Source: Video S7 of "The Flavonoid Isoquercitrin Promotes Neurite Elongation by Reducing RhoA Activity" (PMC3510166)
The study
The authors culture NG108-15 cells, a mouse neuroblastoma/rat glioma hybrid line, on laminin with isoquercitrin, a plant flavonoid, alone or with drugs that act on RhoA signalling. They follow cell shape and the length of neurites (the long thin processes from the cell bodies) by time-lapse imaging, and ask whether the small GTPase RhoA is involved.

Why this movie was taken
Cells kept for about 48 h in 40 µM isoquercitrin were then given calpeptin (0.2 unit/ml), used here as a RhoA activator. A companion movie shows isoquercitrin cells without calpeptin. This is a single greyscale transmitted-light field with no fluorescent marker, from a Cell-IQ live imaging system (logo at lower right). For this type of experiment, the paper says imaging began about 5 min after calpeptin was added, with up to about 1 min per cycle. The caption gives 60 min; the printed clock runs from 0 to 1 h 14 min 42 s. No scale bar is shown.

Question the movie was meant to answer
Does adding a RhoA activator change the shape of isoquercitrin-treated cells and their neurites, and if so, how and when?

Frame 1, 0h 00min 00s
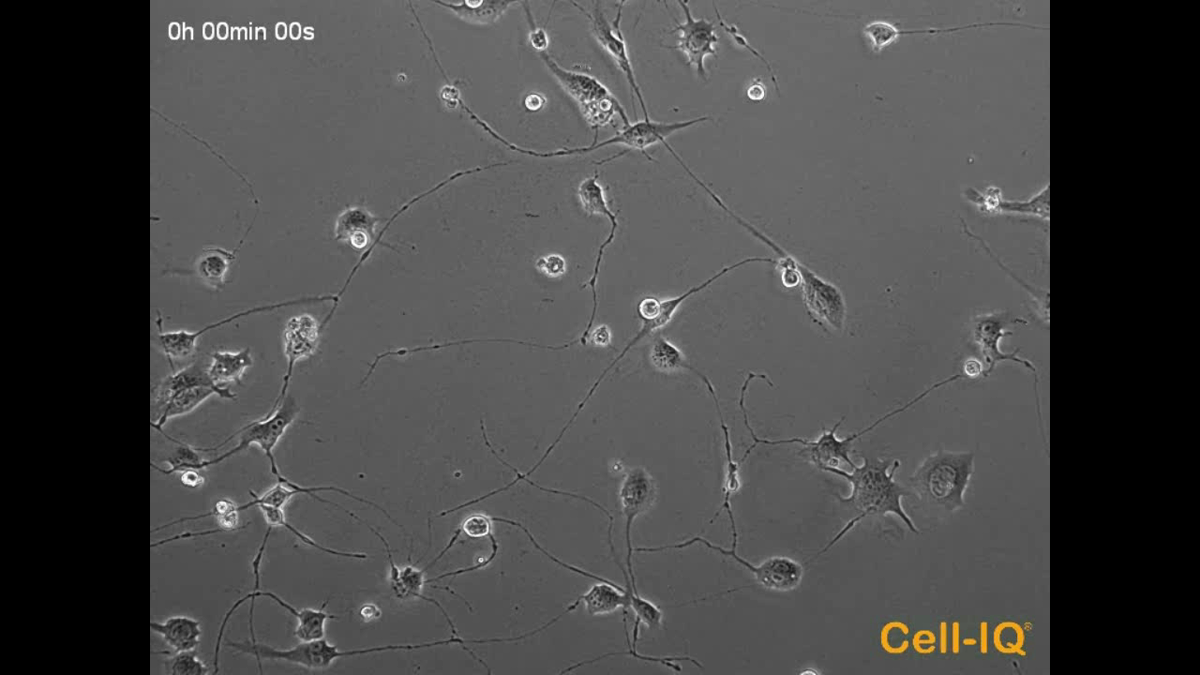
These NG108-15 hybrid cells have taken on a neuron-like form after about 48 h in isoquercitrin. Many extend thin processes several cell-body lengths long, some branched or beaded with small swellings, that cross or contact other cells. A neurite of this kind normally has a microtubule core that supports its length and carries transport, an actin-rich tip that explores, and integrin contacts that hold it to laminin. Against these works actomyosin tension: active RhoA stimulates ROCK, which raises myosin II activity and pulls processes and cell bodies inward. In the related mouse neuroblastoma line Neuro2A, a receptor that works through Rho and ROCK makes cells round up and withdraw neurites, and blocking myosin II reduces the rounding (PMC4179426).

Calpeptin tests whether the long-neurite state depends on keeping that contractility low. It also inhibits calpain, so shape changes alone would not prove RhoA's role.

For now the network looks extended and anchored. Most somata are spread and phase-dark, several with spiky or angular edges, and the long neurites remain continuous. The scattered round, phase-bright cells are weakly attached, dividing or dying; one frame cannot say which, and they should not be counted as a drug response. If the paper's 5 min lag applies to this frame, the cells are already in early exposure, but nothing here marks the addition, so it could equally be a baseline taken before calpeptin.

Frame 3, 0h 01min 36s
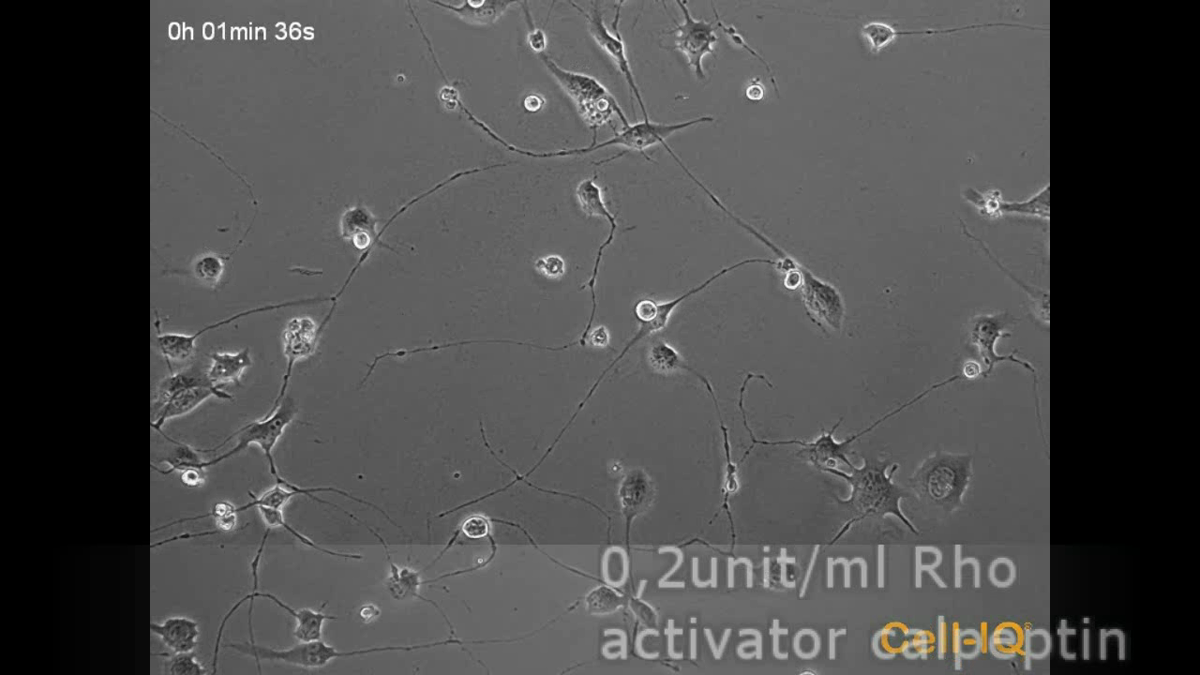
The neurite network is essentially unchanged over these 96 seconds, so if calpeptin has already raised RhoA activity, the contractility has not yet overcome the cells' adhesion and microtubule support. The long processes keep their courses, branch points and varicosities, and the hooked branch on the spiky cell near the large multipolar soma holds its shape. That multipolar cell also keeps its pointed corners and concave edges, as expected if its laminin contacts still hold.

One isolated soma on the left, at the base of a very thin neurite, looks slightly more compact, but a change this small in one cell could be ordinary edge movement. The caption partly hides the lowest cells, so their fading is not neurite loss.

This stillness doesn't argue against RhoA. If calpeptin is present, the cells have had only about 6 to 7 minutes, and drug entry, ROCK and myosin activation, and adhesion release could all delay a visible response. If it has not yet been added, this is simply how steady the untreated network is.

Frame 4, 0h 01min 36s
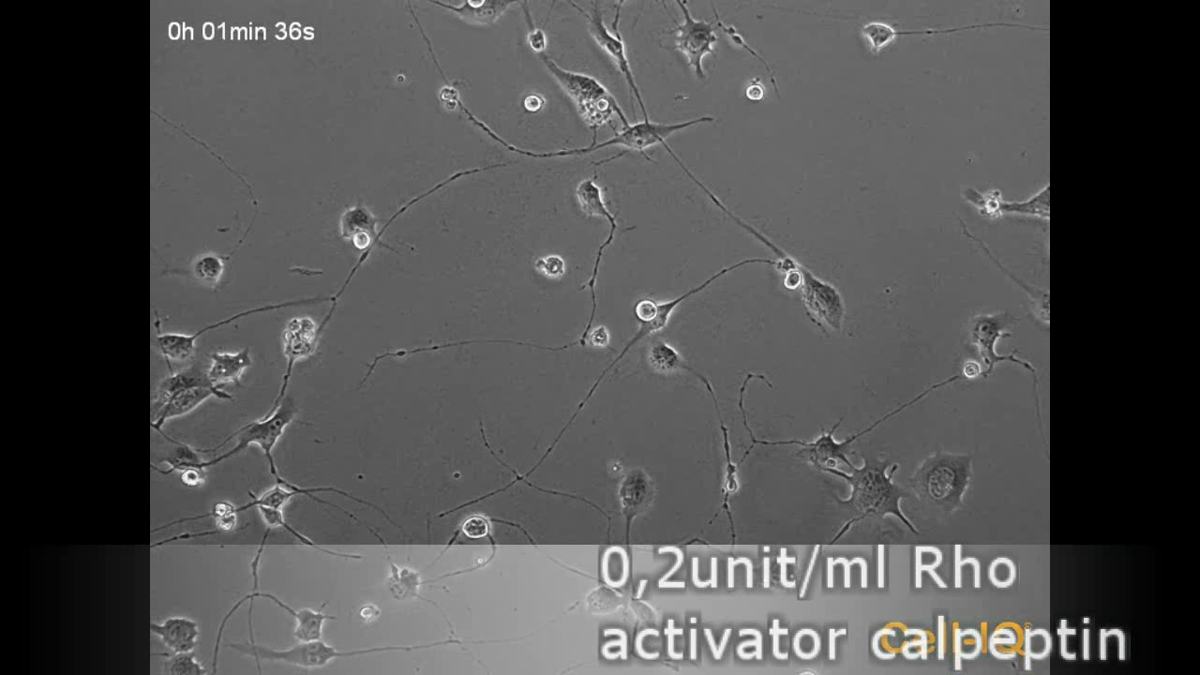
No biological time has passed: the clock still reads 1 min 36 s, and every soma, neurite and varicosity sits where it was. The paler lower cells lie behind the strengthening caption and have not changed, so this pair says nothing for or against RhoA activation.

The held view does refine one earlier point. One rounded, phase-bright soma just above the caption still bears several continuous, beaded processes, so it is probably a neurite-bearing cell with a poorly spread body rather than one that is detached or dying. Since it already looked this way, soma rounding and neurite loss need to be judged separately: a contractile response would be shown by spread cells newly rounding, or by processes shortening from their tips, after this point.

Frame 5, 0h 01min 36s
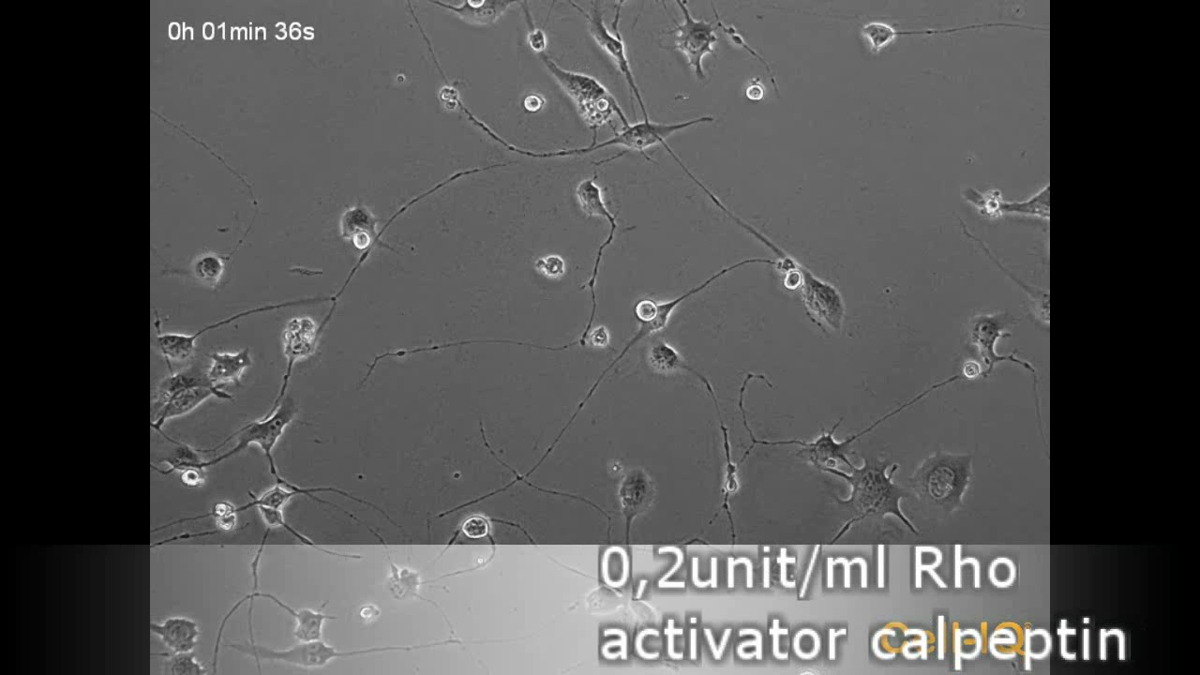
The cells have had no further time to respond: the clock still reads 1 min 36 s, and the same somata, neurites and varicosities are in the same places. This is a repeat of one moment, so it can't count as evidence that the network resists calpeptin.

It does fix a useful starting point for judging tension. The spindle-shaped cell at mid-field sends out two opposite neurites, and the lower one runs nearly straight to a point where it meets a thinner process, then continues to a free end. A straight course suggests the neurite is already under some tension between its soma and its laminin contacts, though shape alone can't measure that. If RhoA-driven contraction outgrows this adhesion, that free end should move back toward the soma. The round, phase-bright body against this soma is probably a separate, poorly attached cell, since the soma beside it remains spread.

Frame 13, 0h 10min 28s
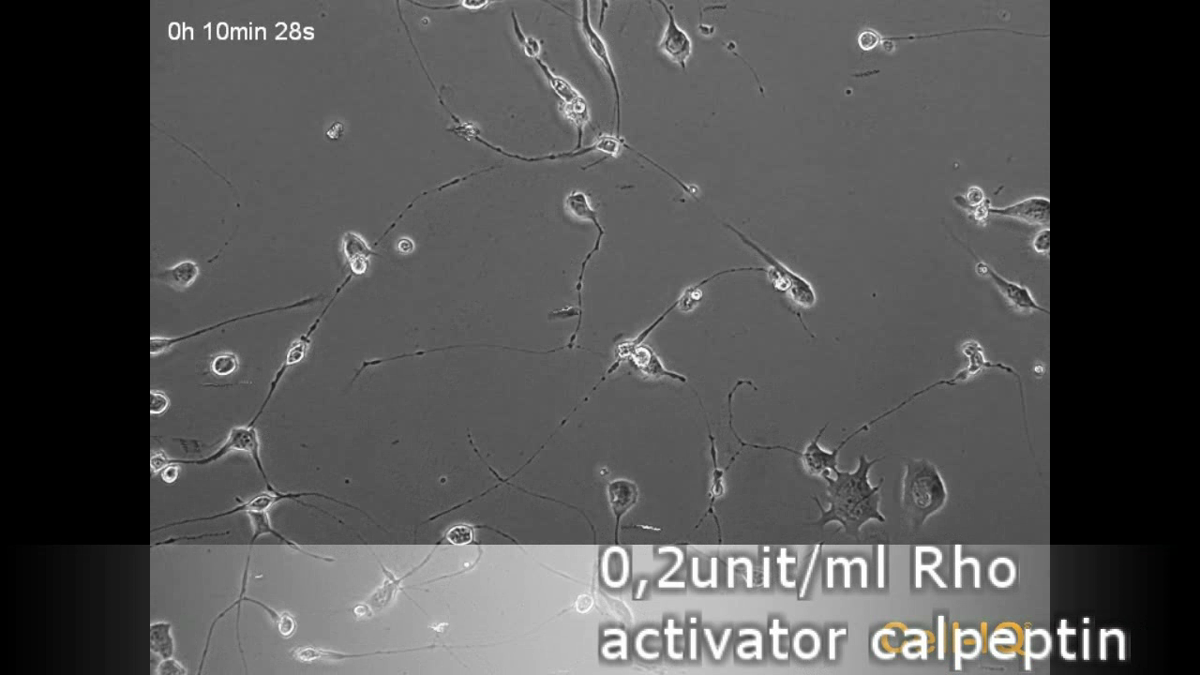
The somata have contracted sharply while most long neurites stay anchored, which fits rising actomyosin tension acting first on the cell bodies. Nothing had changed by 3 min 12 s, and then the recording pauses for more than 7 min. The field has shifted and loose cells have moved across the pause, so this is probably when calpeptin went in. If so, the earlier frames are a baseline and the response took no more than about 7 min.

The triangular cell at the upper right has rounded up, the spiky one near it has lost most of its points, and the spindle at the upper junction is compact, bright and missing its side process. The large multipolar cell still has many points but has drawn in its longest arm, so its adhesions only partly resist the pull.

Neurites look thinner and more beaded. The straight one leaving the upper junction has a gap where it is either too thin to see or broken. Yet the mid-field neurite's free end has not moved back, so soma contraction has come before tip retraction there.

RhoA–ROCK activation could explain this: in adult sensory neurons another Rho-activating signal raises RhoA activity within 10 min and withdraws growth cones within 15 (PMC5641356). Calpain inhibition or handling could also contribute.

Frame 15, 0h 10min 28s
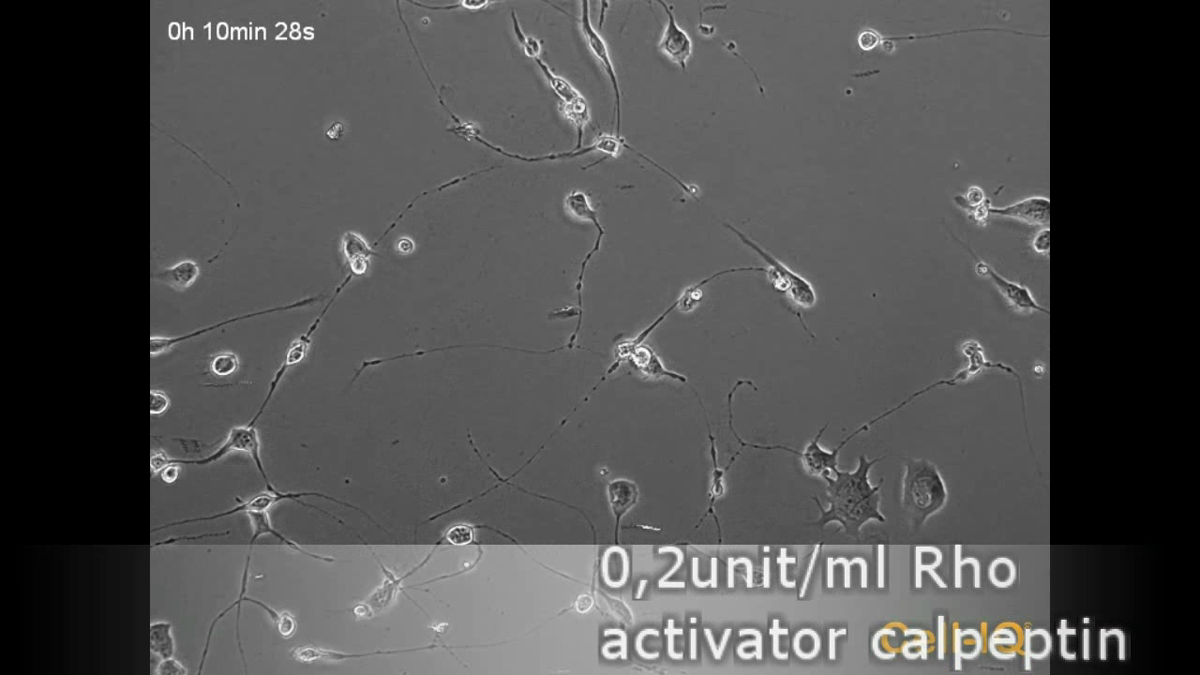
The cells have had no more time to respond: the clock still reads 10 min 28 s, and the somata, neurites and beads match. The contracted state neither deepens nor recovers here, so this pair gives no rate for the response.

The held view does show how unevenly the mid-field neurite is built. Near its soma it is a string of swellings joined by very thin links, while beyond its crossing with another neurite it is thicker and more continuous, right to its free end. In other neurites, stretching or loss of cytoskeletal support can gather cytoplasm into beads, so tension from the contracting soma is a plausible cause. Some varicosities were there from the start, however, so beading alone is weak evidence. On the same cell group, a short, thick process tapers into a faint thread toward the cell below, possibly cytoplasm drawn back along a tether that is still attached. Later shortening of the thick part would support that.

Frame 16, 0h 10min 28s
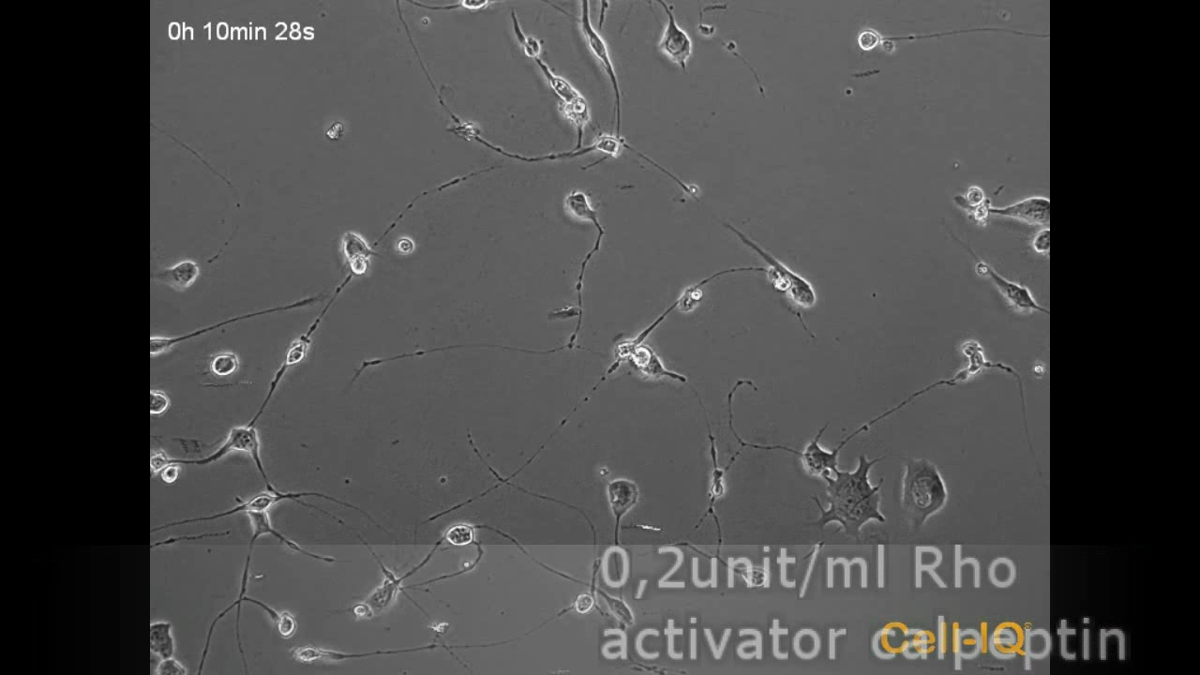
The cells have had no more time to respond: the clock still reads 10 min 28 s, and the somata, beads and free neurite ends have not moved. The lower cells look clearer only because the caption is fading, so this is not a recovery.

The clearer view does extend the earlier reading to the lower field. The oval, phase-bright soma at the caption's edge, probably the rounded neurite-bearing cell noted before, still has long processes on both sides. One runs unbroken to a junction beside a small bright cell and a flatter, spindle-shaped one. The small bright cell was broad and angular at the start, so it has rounded beside a neighbour that stays spread. A compact soma can therefore keep its neurites at this stage, perhaps because their microtubules and laminin contacts still bear the load. The broad cell beside the large multipolar one is also still flat, but it has lost its thin outer margin and become narrower. Contraction is therefore uneven between cells. Differences in adhesion or RhoA–ROCK activity could explain that, but this view cannot separate them.

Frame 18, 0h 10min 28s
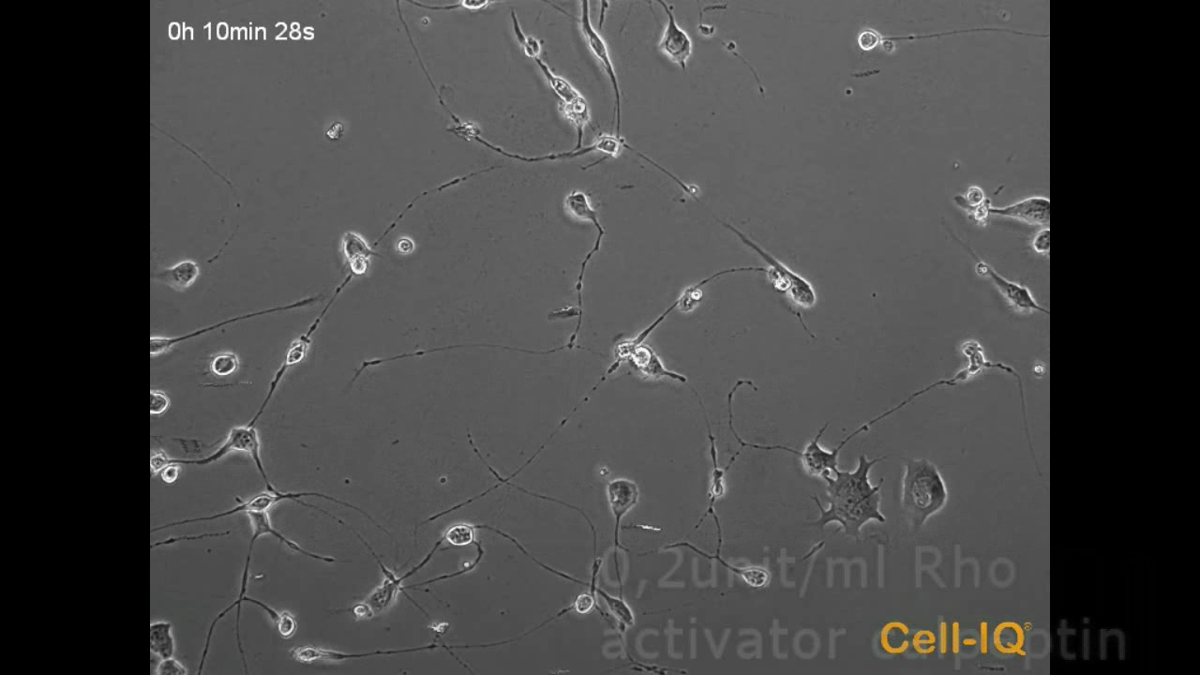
The cells have had no more time to respond: the clock still reads 10 min 28 s, and every soma and neurite visible before is where it was. Only the caption has faded, so the sharper lower cells are not recovering or regrowing.

One cell that the lettering had obscured adds to the case that neurites outlast soma compaction. At the start it was a broad, dark oval; now its small, bright-edged soma tapers into a continuous process that soon forks. One arm climbs to the small bright cell below the hooked branch. The other, which reached the neighbouring cell's process at the start, is now thick near the fork and thins to a barely visible thread before that neighbour. The teardrop outline fits a soma held under tension by an anchored neurite.

The short, dark thread to its right lies where the multipolar cell's thick lower process ran at the start. It is probably the far part of that process, with its link to the soma thinned to near invisibility, rather than debris. Whether the link has broken cannot be told here.

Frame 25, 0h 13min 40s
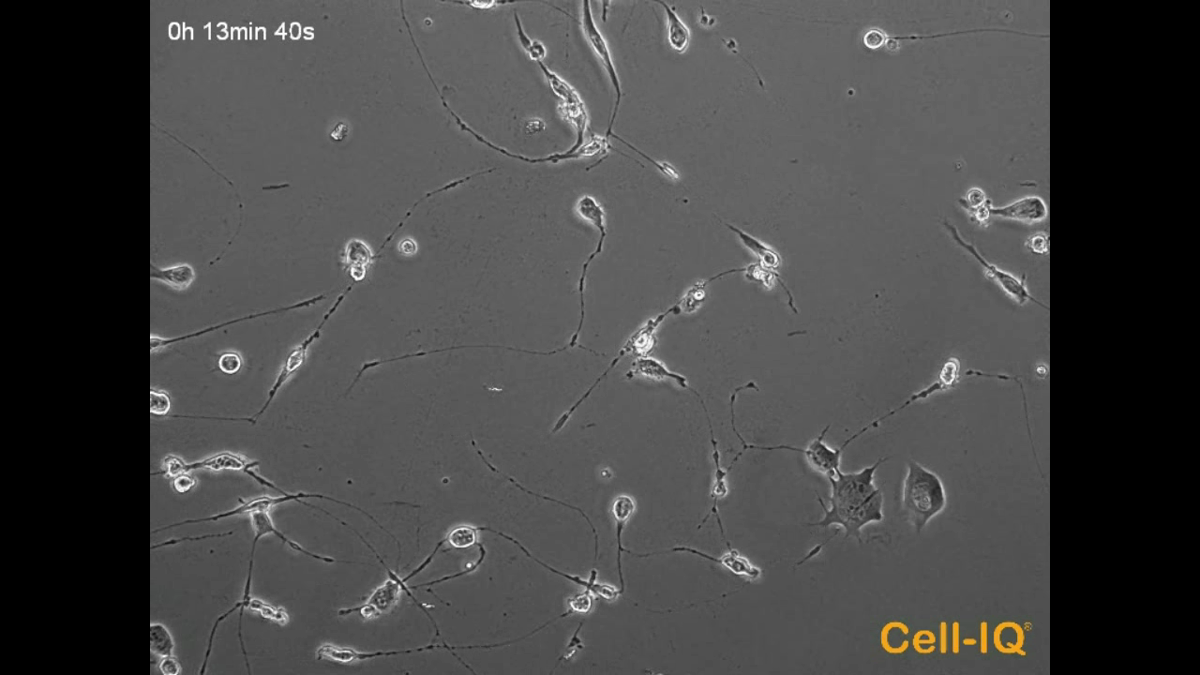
The response has reached the neurites: the mid-field neurite is pulling back from its free end, after its soma had already compacted. Its end reached the crossing by 12 min 04 s and has since moved well toward the soma, leaving a little under half of its 10 min 28 s length. The remaining tip is thick, so its cytoplasm is probably being drawn back as laminin contacts give way. The neurite it crossed keeps its course, so release differs between processes.

Somata also move toward processes that still hold. The cell at the right that shares a neurite with the spiky cell slides along that beaded neurite and visibly loses continuity with its other process. On the left, the triangular cell parts from the neurite above it and draws sideways into a narrow, bright body, while still tied to the spread pair below. Below the upper junction the gap has widened and a bulb-tipped end recoils, favouring a break or detachment over mere thinning.

The large multipolar cell stays spread, and the short process with a thread has not clearly shortened. RhoA–ROCK tension fits, but adhesion loss could contribute.

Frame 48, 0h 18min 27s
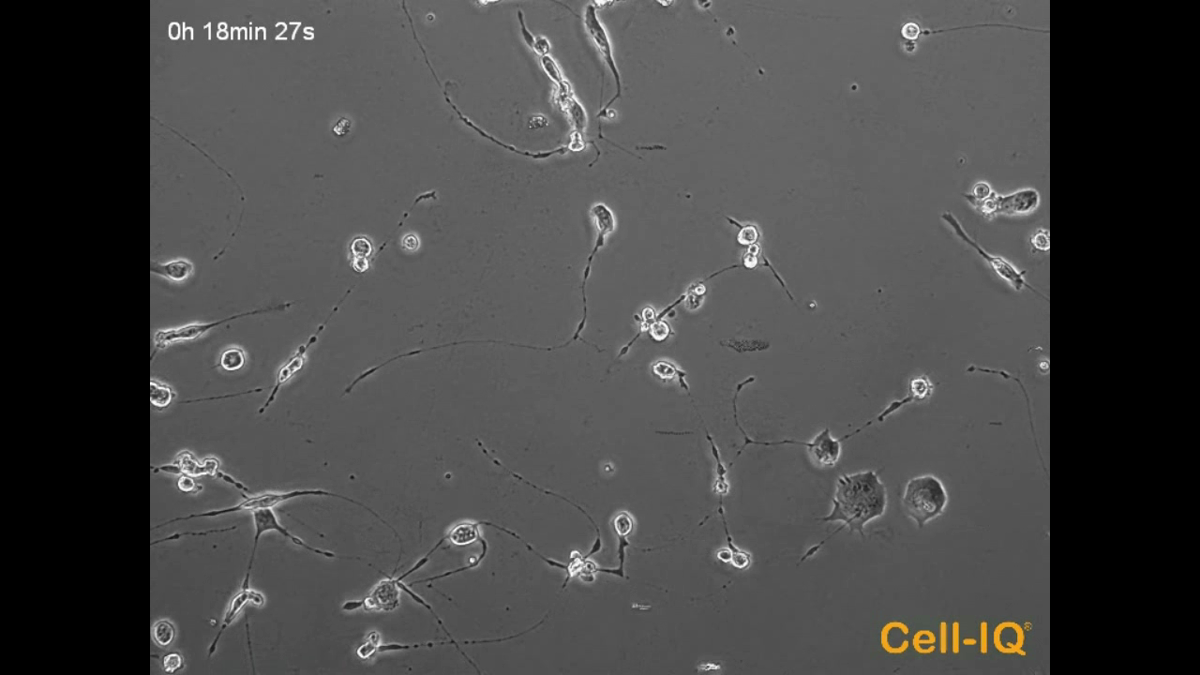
Contraction has now reached the best-spread cells. The large multipolar cell holds its remaining arms until 16 min 51 s, then within 96 s pulls most of them in, separates from the spiky cell and becomes a compact polygon with short spikes, probably retraction fibres at remaining adhesions. Its broad neighbour also draws in its margin. Such abrupt release after a delay suggests tension finally exceeding laminin adhesion, so strong anchorage only postponed the response.

Elsewhere, the mid-field neurite keeps shortening while the cells at its base become bright spheres, and the lowest cell in that chain withdraws its leftward process, leaving a faint beaded trace. The right-hand cell slides further toward the spiky cell, leaving its former process stranded in place, so some processes are severed rather than reabsorbed. The slender left-hand cell's long beaded process lets go at its far end and draws back in the last 96 s.

On the short process with a thread, the tip stays put while the soma compacts toward it, which weakens my idea that its cytoplasm was being drawn back along the tether. The long bent neurite persists, and so does the hooked branch, though the curl at its end is being lost. Microtubule support or adhesion probably differs between neurites.

